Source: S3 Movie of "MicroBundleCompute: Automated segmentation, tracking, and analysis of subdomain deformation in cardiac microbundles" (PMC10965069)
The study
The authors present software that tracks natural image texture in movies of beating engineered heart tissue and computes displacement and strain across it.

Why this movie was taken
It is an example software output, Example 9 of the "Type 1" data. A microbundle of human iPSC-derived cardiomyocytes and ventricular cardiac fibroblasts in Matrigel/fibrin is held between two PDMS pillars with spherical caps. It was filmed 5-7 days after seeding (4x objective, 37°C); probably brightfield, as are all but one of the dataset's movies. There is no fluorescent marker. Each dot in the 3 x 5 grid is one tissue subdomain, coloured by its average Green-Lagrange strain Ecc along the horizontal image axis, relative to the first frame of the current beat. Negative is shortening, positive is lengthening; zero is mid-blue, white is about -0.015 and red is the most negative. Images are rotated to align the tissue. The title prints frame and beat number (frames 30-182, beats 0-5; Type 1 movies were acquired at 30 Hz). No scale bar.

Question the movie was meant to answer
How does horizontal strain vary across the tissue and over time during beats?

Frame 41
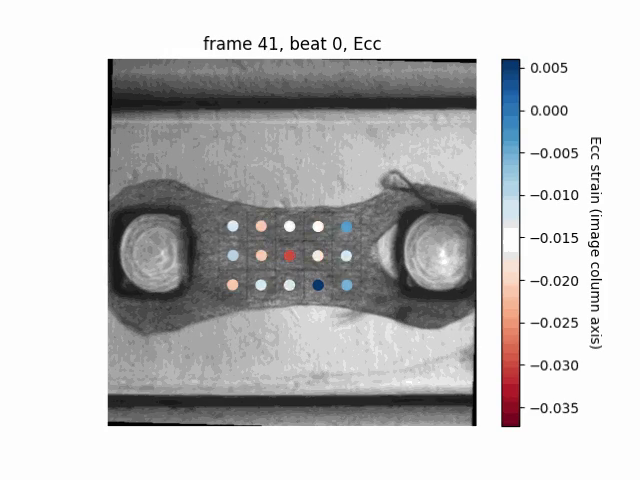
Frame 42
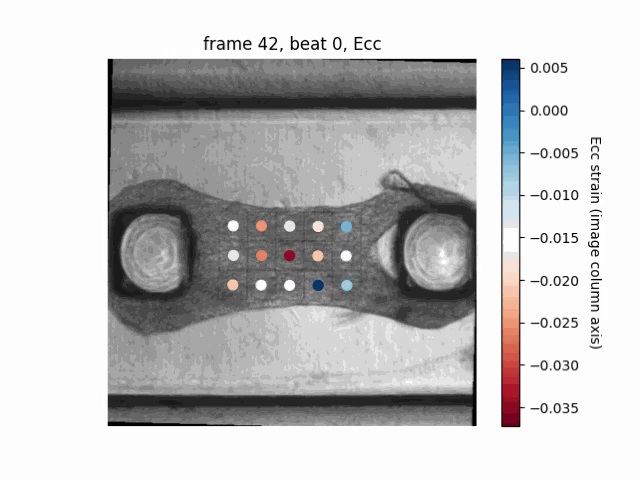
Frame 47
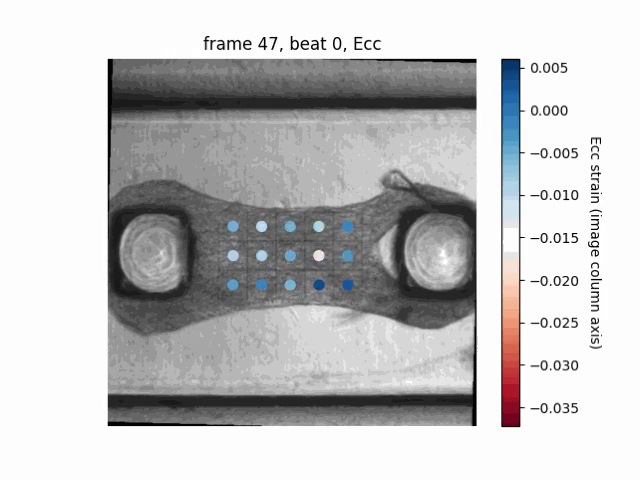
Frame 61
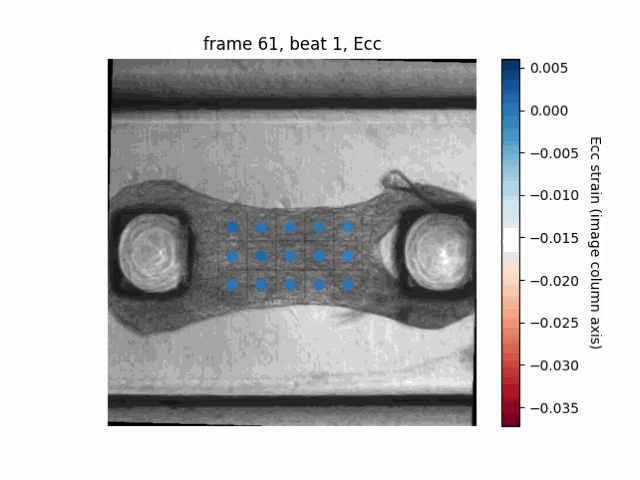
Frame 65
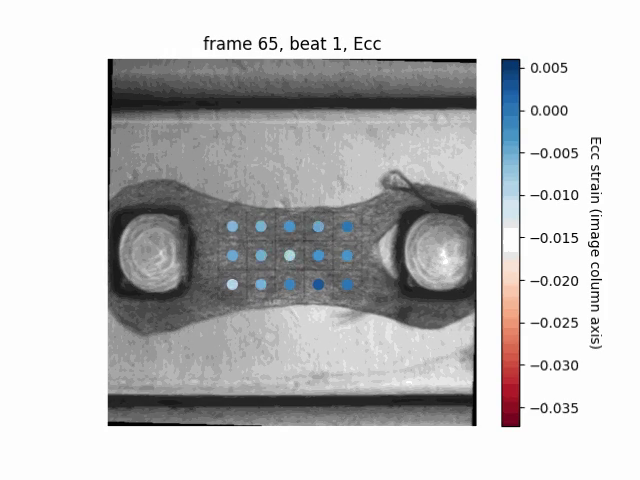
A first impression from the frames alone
One subdomain lengthens in every beat while its immediate lateral neighbour shortens by about 2%. Seen: the lower-row subdomain reads about +0.004 to +0.006 near every peak (clock frames 42, 69, 95, 121, 147, 170), in step with its neighbours' shortening, while the adjacent middle-row subdomain reaches about -0.023. This is a difference of almost 0.03 across one subdomain width. Known: in series, weak or non-contracting muscle is stretched by stronger muscle, as in infarct scar. Inference: the site is poor in myocytes, misaligned or electrically silent, with strong local shear at its border with the middle row. The stretch is close in size to the tracking residuals, so failure to shorten is firmer than true lengthening. The scale end probably equals the data maximum, so hidden extra stretch may not be an issue.

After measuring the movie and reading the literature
One tissue patch stretches while its neighbours shorten
In one beating engineered heart tissue, the tracking software reports that one edge patch of fifteen lengthens by about half a percent in all six beats while the patch beside it shortens by about 2.4 percent; the paper already plots this curve for its first beat, and the cause is untested.

During each contraction of this one microbundle, most tissue between the pillars shortens along its long axis. One patch near the lower free edge does not. Its decoded strain is +0.004 to +0.005 at six of six peaks, while the subdomain directly above reaches -0.022 to -0.026. It is the only one of fifteen that is positive at peak. As software output the observation is confirmed.

Whether the tissue truly lengthens is less certain. The decisive test, retracking the raw movie by another method, could not be run. The spacing between neighbouring subdomain centres speaks against net stretch: it still shrinks by 0.8-1.0% on both sides, more than the colours predict, although similar mismatches occur elsewhere. My own tracking of the compressed texture could not decide the sign. In favour, strain refitted from the displacement movie is positive at the patch in 71 of 72 beat fits across window sizes and models, and only five of 80 windows over the right half are positive, all at this patch. That map comes from the same tracker, and half a subdomain of shift removes the sign. The paper's own low-strain tests with a passive inclusion have errors of 0.0006-0.006, as large as the signal. Failure to shorten is the safer statement; true stretch, within an area smaller than a subdomain, is about an even bet.

Positive subdomains also occur in Type 3 Example 6, in five of five beats, and in printed plots of Type 1 Examples 7 and 8. They are absent at peak in Type 1 Example 10 and Type 2 Example 3.

The most economical biology is a weak patch in series with stronger tissue. Das and colleagues saw +0.6% passive stretch in the laser-injured centre of a similar microtissue. Why this patch is weak is untested. The diagonal contraction the authors report in this example makes fibre tilt as plausible as missing or silent myocytes, and the unequal pillar forces, about 27 and 15 microNewton, show that the tissue is unevenly loaded.

The source paper plots this curve: C4 is the lone positive trace in Fig 5 and Fig S2_1. The text does not comment on it, but reads positive strain elsewhere as necking and warns about subdomain size. The result is a plotted curve of a known kind. The next step is the shared raw movie with shifted grids and all strain components, then calcium imaging and staining of such tissues.

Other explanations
1. Tracking bias repeating with each beat (few poorly tracked points, edge or out-of-plane motion). For: strain errors in the paper's noiseless low-strain tests with a passive inclusion are 0.0006-0.006, as large as the +0.005; C4 lies near the free edge with an out-of-focus flap just outside; the dot centroids disagree. Against: an extended cluster of windows shares the sign, while the other four lower-row subdomains are negative. Repetition in 6 of 6 beats does not exclude a repeating bias. About 35% for the sign, 20% for the whole failure to shorten.
2. Fibre tilt: the paper reports a diagonal contraction pattern in this example, so horizontal strain could miss shortening along a tilted axis. Compatible with the above; untested because the other strain components are not shown. About 25% as main cause.
3. Uneven loading: this tissue's left pillar reads about 27 uN and the right about 15 uN per beat, and the authors suggest asymmetric attachment. It may contribute, but does not predict one patch beside a normally shortening one. About 10%.
4. Necking as in Type 3 Example 6. The patch does not span the tissue width. About 5%.
5. Display or scale error: rejected, Fig 5 agrees. Under 2%.

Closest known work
PMC10965069 (source, opened): plots this same subdomain for one beat; cause not discussed. PMC9662801 (passages opened): nearest biology. Two-pillar cardiac microtissue, corner-point tracking and averaged Green-Lagrange strain; the injured centre goes from -1.4% to +0.6 +/- 0.2%. Same sign and size; differs in that the injury was deliberate, central and larger. PMC13492994 (passages opened): 670 fibre-scaffold tissues, heterogeneity measures and strain maps with local extension; a different platform, no such edge patch in the passages read. PMC11304080 (search listing only). Wang et al. on necking: only through the source's citation. Left as new: only that the plotted pattern repeats in 6 of 6 beats and is localised within the subdomain.

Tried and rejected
Affine tracking of the compressed background was rejected as evidence on sign: it changed with window size and agreed weakly with the decoded strains. A first decode of Type 3 Example 6 sampled the wrong row and was replaced. Type 2 Example 3 values in a check are in tick units and were converted with the bar picture shown there. White dots decode to one level (-0.015), limiting precision for those subdomains but not C4 or B4. The claim of strong border shear was not testable: no shear component is shown.

